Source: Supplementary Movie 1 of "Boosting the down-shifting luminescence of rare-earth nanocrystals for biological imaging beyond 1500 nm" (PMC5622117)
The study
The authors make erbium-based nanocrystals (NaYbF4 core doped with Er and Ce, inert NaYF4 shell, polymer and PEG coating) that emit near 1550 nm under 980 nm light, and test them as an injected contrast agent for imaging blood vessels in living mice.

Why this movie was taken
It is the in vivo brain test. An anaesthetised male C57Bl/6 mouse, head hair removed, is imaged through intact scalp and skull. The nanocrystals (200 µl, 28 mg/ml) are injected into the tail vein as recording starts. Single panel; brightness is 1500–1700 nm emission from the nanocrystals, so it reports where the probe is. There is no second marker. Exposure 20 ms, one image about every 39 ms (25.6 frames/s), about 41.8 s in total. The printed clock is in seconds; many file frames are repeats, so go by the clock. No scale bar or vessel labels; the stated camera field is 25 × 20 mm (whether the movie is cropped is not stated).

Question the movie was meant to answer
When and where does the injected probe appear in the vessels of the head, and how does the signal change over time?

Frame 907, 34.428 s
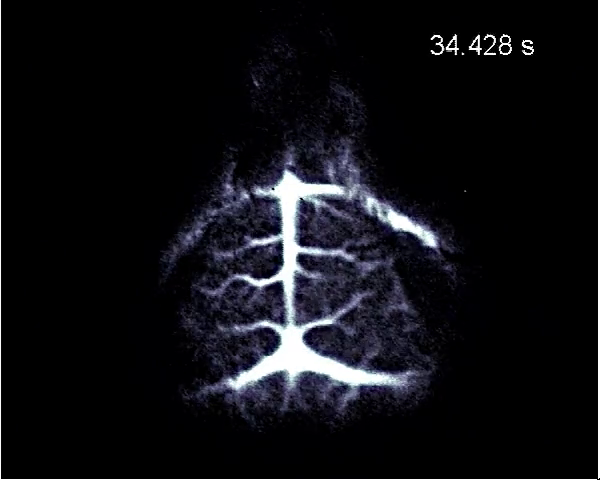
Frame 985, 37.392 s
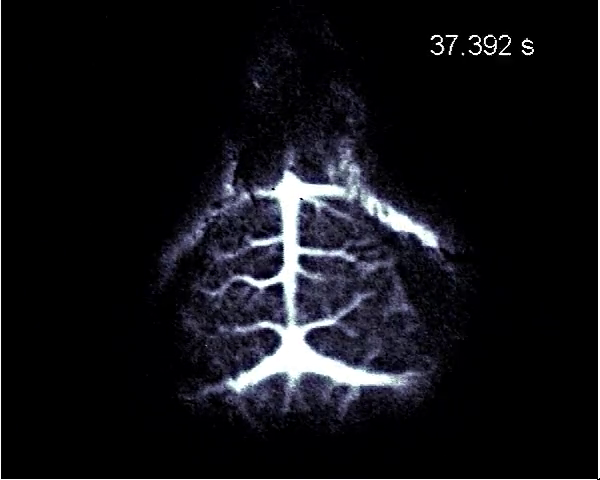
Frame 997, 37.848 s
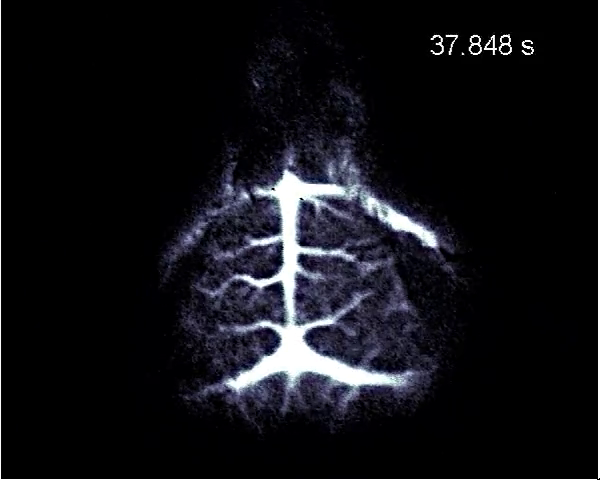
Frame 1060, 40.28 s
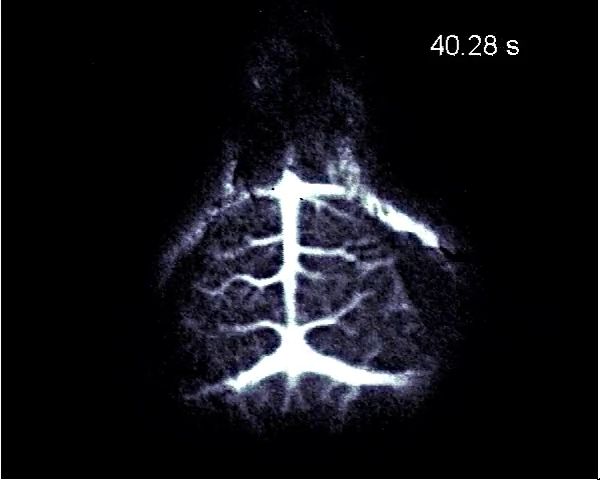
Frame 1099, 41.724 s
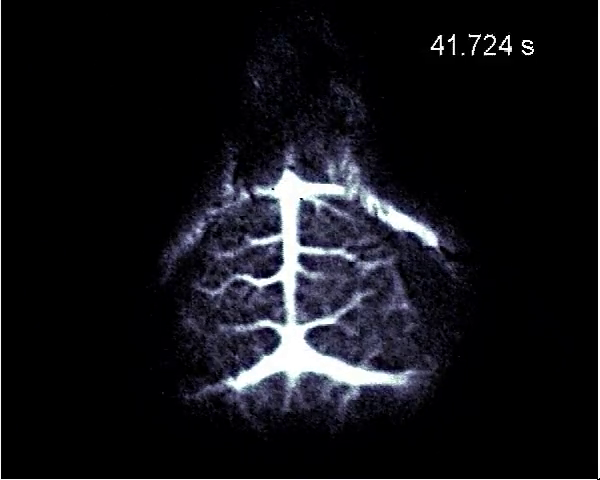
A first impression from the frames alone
Cortical haze gains proportionally more than the veins late in the recording. By the notes, haze rises about a sixth while tributaries rise 5-10% (34.96-37.39 s). It then rises nearly a tenth against a few per cent (38-40.28 s), and about 5% against little change (to 41.72 s). The head is almost still for most of this time. 'Rising together' is therefore too simple, because the parenchymal signal seems to outpace the venous signal. Candidates are more blood in microvessels (for example CO2-driven dilation if breathing is failing), slow leakage or wall adhesion, and filling scalp or skull capillaries. A dull explanation is also possible: partial vein saturation, and a dark cut-off that inflates fractional gains in dim areas. The gain difference is measured; its cause is inference.

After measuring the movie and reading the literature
Brain haze outpacing veins: likely a cut-off effect
In the last seven seconds the faint glow between brain veins brightens by a larger percentage than the veins on screen, but the movie's dark level has been cut off, and when a plausible level is put back the difference shrinks to within a few per cent in either direction.

The decisive test, raw data with a true zero, cannot be run here, and no dye, CO2 or tissue control exists. This is one mouse in one movie.

The glow between cortical veins comes from probe in unresolved vessels plus scattered light (established knowledge). If it outgrew the veins, that could mean dilating microvessels or retained particles. The first reader saw this in the last seven seconds, and on screen it is there: haze gained more than unsaturated tributaries in 3 of 3 windows, 24% against 14%, 13% against 9% and 9% against 6%, and in 45 of 45 haze blocks. In grey levels, though, veins gained more than twice as much.

Percentages need a true zero. About 70% of late pixels are exactly black, and the head before injection is almost wholly zero, despite noise of 6-9 levels in dim areas later. A dark level was therefore cut off, which inflates percentages where the image is dim. Accordingly, gains fall from 155% in the dimmest brain pixels to about 34% in the brightest.

Vein-minus-haze contrast is free of the offset. It rose 1.24-fold (1.20-1.29), and haze matches if 27 levels (19-38) were removed. The authors' 41.8-s profile (Fig. 4g) suggests 38-70, or about 19-45 after removing its air baseline. At 27 the haze excess is +0.2%, +0.7% and -0.7% in the three windows, none distinguishable from zero, and only 18 of 45 blocks exceed the vein factor.

Several results go the other way. At an offset of 19, an overall haze excess of 3.8% (0.2-7.5) remains, with 37 of 45 blocks above the veins; the left side reaches 7.1%. At 45 it becomes a 5.4% deficit. Haze also rose more than all three extracranial regions (1.24 against 1.17-1.22 at an offset of 27), so the rise is not uniform over the head. Before 28 s a single offset fails, so slower change in the haze-to-vein ratio, or a nonlinear display, is open. A synthetic 5% haze-only gain shifts the fitted offset by 10 levels, so a few per cent cannot be separated from offset error.

Sinus scatter is not dominant beyond 9 px, and saturation was excluded by pixel choice. Dilation, leakage and adhesion were not tested directly. The hindlimb movie is no control. The nearest paper opened, PMC3485229, compares brain and vein kinetics with ICG. The source paper plots no haze kinetics.

Seen: a larger percentage gain on screen. Inferred, at about 80%: the dark cut-off makes most or all of it. The first reader had listed this dull possibility.

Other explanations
- True haze-specific gain (CO2 dilation, leakage, wall adhesion): about 10-12%. Tests needed (plasma dye, end-tidal CO2, tissue after perfusion, raw data) cannot be run. For: residual excess if c is near 19, mainly on the left. Against: 0 of 3 windows show excess at c=27. In synthetic data a 5% haze excess moved the fitted c from 27.5 to 37.5, so excess and offset trade off, and only the independent c limits it.
- Scatter from saturated sinuses: not dominant (about 5%). Fractional gain is 93-82% at 3-9 px, then 49-69% with no steady fall out to 70 px. Near-sinus haze may be partly scatter.
- Vein saturation: unlikely. Vein pixels were chosen with under 2% of values saturated, and the saturated fraction was 0.0 through frame 1051.
- Scalp or skull filling: not favoured (about 3%). Extracranial tissue rose less than haze in 3 of 3 regions at c=27; scalp directly above the brain was not separable.
- Probe brightening: unlikely. Flat emission for 120 min in vitro (Supplementary Fig. 6).

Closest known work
- PMC3485229 (opened, passages) is the nearest: intravenous ICG through mouse skull, with different time courses over cerebrum, large vein and muscle. Same: tissue and vein kinetics compared. Differs: bolus timing with ICG; no late haze-over-vein claim in the passages read.
- PMC5622117 (source, opened): same movie, single-time profile only.
- PMC5862886 (opened, passages): same type of through-scalp NIR-II movie, flow speed only in the passages read.
- PMC8581431, PMC12927245, PMC7317444 (listings only): Er-probe limb perfusion; hypercapnia and vessel dilatation; pCO2 in anaesthetised mice.
Left as new: nothing established; only the display effect in this movie.

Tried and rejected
- Raw haze/vein ratio as biology: depends on the offset.
- One offset for the whole movie: rejected; needed c goes from 2.5 (frames 125-341) to 9.4 (301-741) to 27 (905-1101). Correcting for clipping did not remove the change.
- A rise uniform over the whole head (stated too widely in my first draft): rejected; haze exceeds 3 of 3 extracranial regions.
- Sinus scatter as sole source: rejected.
- Movie 2 as control: unsuitable.
- A precise offset from Fig. 4g: not possible; fits vary between columns.

